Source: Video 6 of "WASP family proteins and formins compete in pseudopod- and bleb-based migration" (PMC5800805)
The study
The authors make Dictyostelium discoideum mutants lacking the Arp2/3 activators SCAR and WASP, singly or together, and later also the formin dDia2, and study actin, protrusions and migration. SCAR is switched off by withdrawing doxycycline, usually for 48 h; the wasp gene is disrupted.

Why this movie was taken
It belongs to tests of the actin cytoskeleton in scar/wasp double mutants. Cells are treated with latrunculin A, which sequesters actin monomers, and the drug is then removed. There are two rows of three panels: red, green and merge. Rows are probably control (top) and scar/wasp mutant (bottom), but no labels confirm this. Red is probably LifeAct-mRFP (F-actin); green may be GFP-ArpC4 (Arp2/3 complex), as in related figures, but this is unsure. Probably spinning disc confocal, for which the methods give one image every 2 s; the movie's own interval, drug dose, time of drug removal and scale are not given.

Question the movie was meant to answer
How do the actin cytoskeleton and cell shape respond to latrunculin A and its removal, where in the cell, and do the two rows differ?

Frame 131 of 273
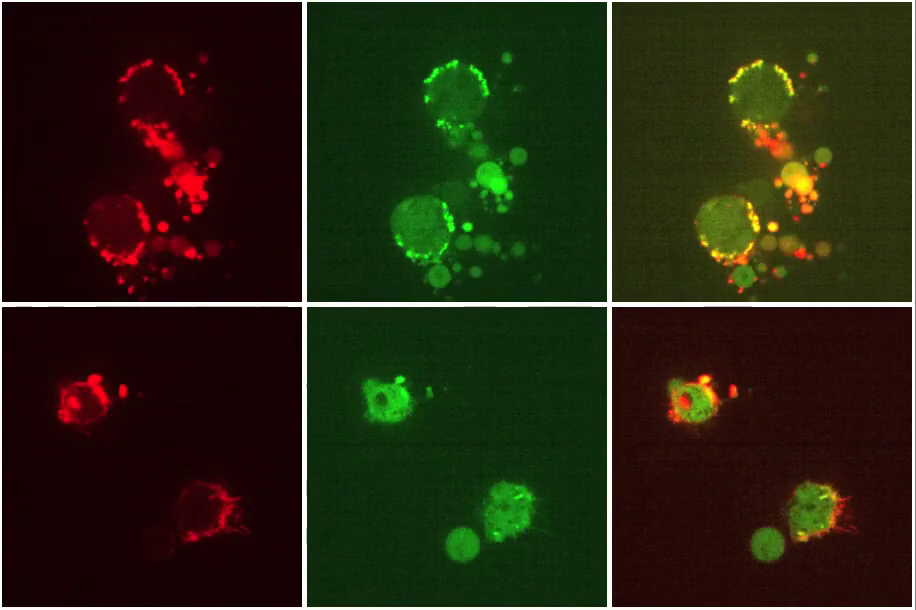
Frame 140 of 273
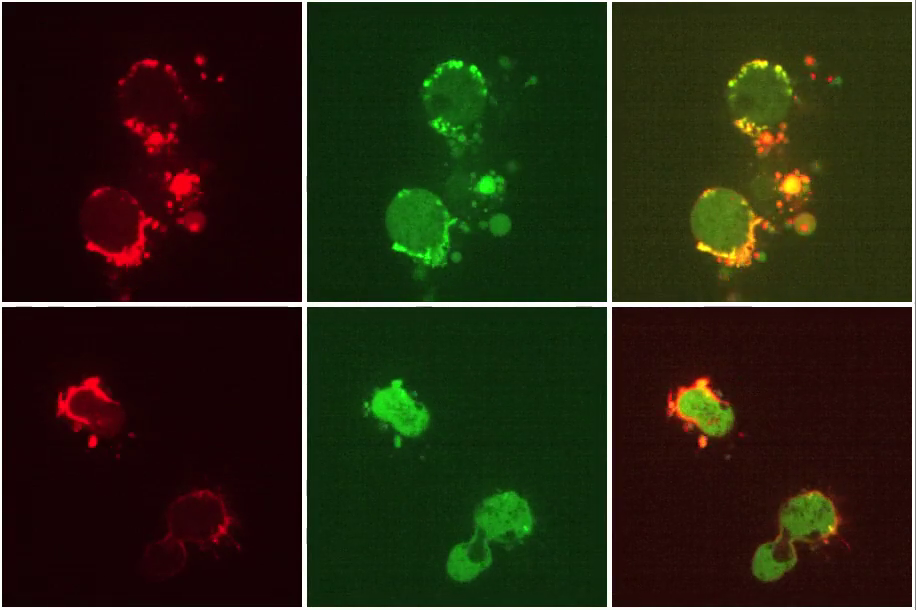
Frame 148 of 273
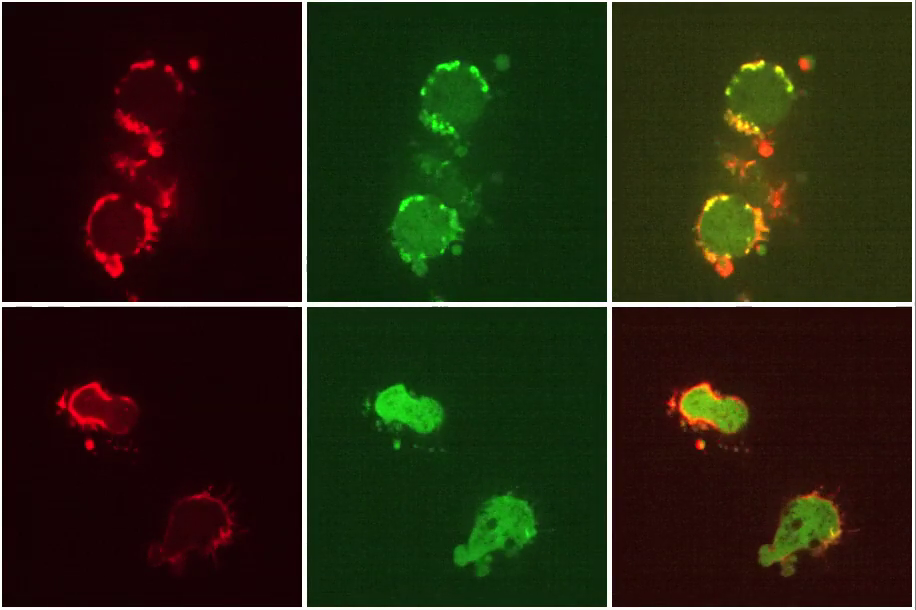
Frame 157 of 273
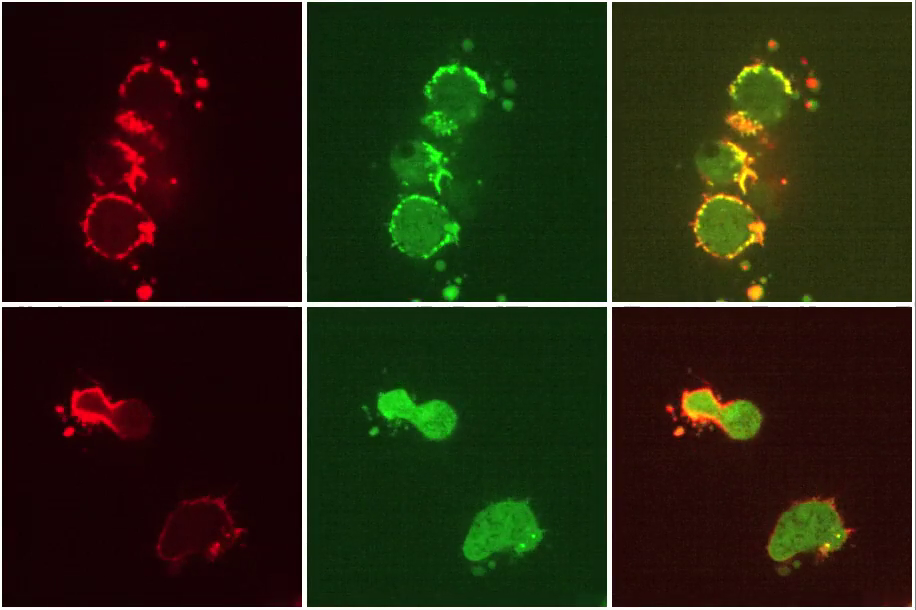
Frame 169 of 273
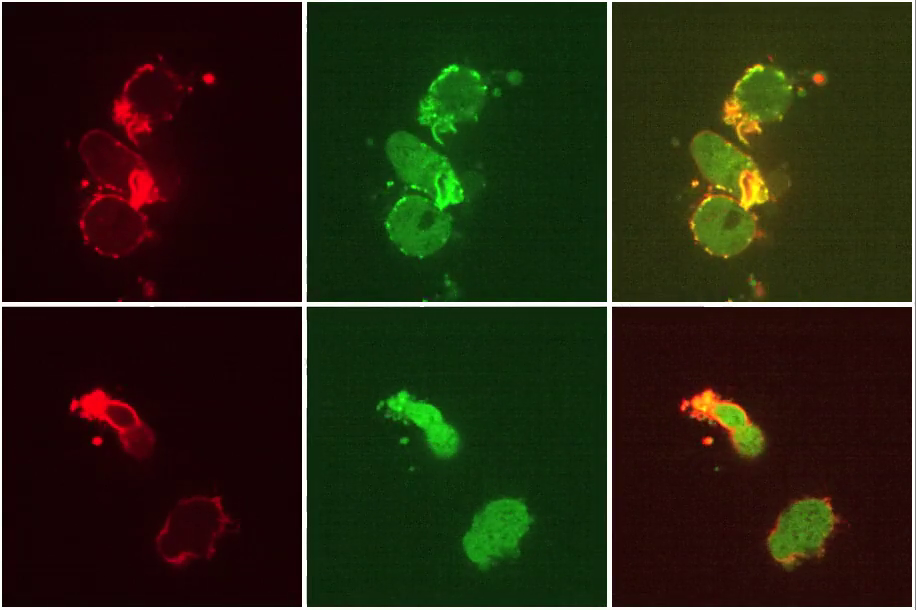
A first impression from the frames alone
Repeated blebs from one end displace the whole mutant cell, rear included. Frames: from about 140 to 212 LifeAct-poor, cytoplasm-filled lobes swell mostly from the same end. Several gain a LifeAct rim, the neck widens, and the LifeAct-rich opposite pole follows (189-205). The centre shifts about two cell diameters by 217, while the neighbour moves less than half. Established: Dictyostelium can use blebs for movement. Inference: cortex contracting behind a fixed weak end may ratchet the cell forward without sustained Arp2/3-rich ruffles. This goes beyond cortex recovery and suggests a migration mode released by recovery from latrunculin.

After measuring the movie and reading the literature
One mutant amoeba moves behind its own blebs
After an actin drug is washed out, one of two filmed amoebae lacking SCAR and WASP, a mutant the paper calls unable to migrate by blebs, pushes blebs mainly from one side and shifts about two cell diameters before stopping; what drives the shift was not tested.

What could not be tested comes first: there is no myosin marker, no view of adhesion, no flow tracer and no untreated double mutant in the same medium. The event is one cell of two in one movie. Its cause is open.

The source paper argues that Dictyostelium lacking SCAR and WASP can bleb if forced, but seem unable to use blebs to migrate until the formin dDia2 is also removed. Video 6 shows such cells (lower row) after latrunculin washout, and one appears to be an exception.

For about 120 frames the upper mutant cell stays round and in place. From about frame 131 it extends cytoplasm-filled lobes to the lower right. The front gains 83 px by 186 while the rear gains 43; then at 186-203 the rear gains 52 px and the front 48. By 217 the centroid has moved 98 px, 1.9 resting diameters, with no overlap with the old footprint. At 160-203 the neighbour moves one pixel, so field drift is excluded. Nine of ten detected expansions lie along the displacement, although some coincide with refocusing of the lobe. The rear/front LifeAct ratio is about 3 during movement and 0.9 after it; Arp2/3 is not enriched at the front.

Several measurements limit the first reading. Five of five later expansions, mostly on another side, give almost no net movement, and the neighbour's one-sided blebs do not carry it away. Blebbing is therefore not sufficient, and the blebbing end is not fixed. The LifeAct rims on new lobes are weak and brief, and the lobes are poor in LifeAct only relative to the rear. A contraction ratchet and 'a mode released by latrunculin' are inferences.

Flow is the main rival. A loose cell crosses at about 30 px/frame late in the movie without moving either study cell, and tethered specks do not stream ahead of the moving cell. This makes dragging less likely but not excluded. Attraction to the neighbour and incomplete SCAR loss also remain.

The paper reports spontaneous, compression-induced and laser-induced blebs in this mutant and bleb migration in the triple mutant, but not this displacement. Symmetry breaking after latrunculin and movement with a stiff rear are known. What remains new is a single double-mutant cell, with dDia2 not deleted, that shifts behind blebs, at odds with the paper's general statement and worth repeating with many cells.

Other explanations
1. Field drift: excluded; neighbour (0,+1) px while the cell moves 78 px at 160-203. 
2. Medium flow dragging a weakly attached cell: about 17%, not excluded. For: open medium, rounded cell, lobe leaving the plane; a loose cell crosses at about 30 px/frame at 264-271. Against: both study cells stay put during that passage, though that is after the movement; tethered specks lie on average 48 px to the left at 178-203 and do not stream ahead, which simple trailing would also give. Flow during 131-217 was not measured. 
3. Pull or attraction by the neighbour: about 10%. The path heads to it and stops there; no tether seen in the frames viewed. 
4. Incomplete SCAR loss: about 15%, compatible with the main reading. The neighbour shows some green patches (frames 127-164); no per-cell SCAR measurement exists. 
5. Shape change only: excluded by zero overlap and rear advance. 
6. Damaged or dying cell: about 5%. It stays intact and rounds up by 273.

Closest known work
Nearest: PMC5800805 (source, opened). Same movie and strain; reports bleb competence and, with dDia2 deleted, bleb migration. What is left as new: one double-mutant cell with dDia2 not deleted that shifts behind blebs after washout. 
PMC3199247 (opened, passages): repeated symmetry breaking in Dictyostelium recovering from latrunculin before motility returns; waves and PTEN, no bleb migration in the passages read. 
PMC4598863 (opened, passages): formin ForA makes a rear cortex that resists blebbing and supports confined movement; no washout in the passages read. 
PMC4328143 (opened, passages): contractility triggers stable-bleb motility in zebrafish progenitors; latrunculin abolishes polarity. 
PMC4552846 (opened, passages): blebs in cut Dictyostelium fragments. 
PMC7007555 (abstract only): compression switches Dictyostelium to blebs.

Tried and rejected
Top-row tracking and the Arp2/3 patch comparison between rows failed, so whether control cells shift as far is unmeasured. The first tracker merged the two mutant cells at 204-208 and later; a seeded watershed replaced it. The U-L step correlation in a check was wrongly computed and is ignored. Free-speck flow has a 10 px limit and would miss the passing cell, so its null does not count. V5 automatic tracks may swap identities: the 16 full tracks have a median net near 14 px in 240 frames, but three read more than four diameters, which, if real, would weaken 'immobile'. No speed in um/min is claimed: Video 6 gives no interval or scale.

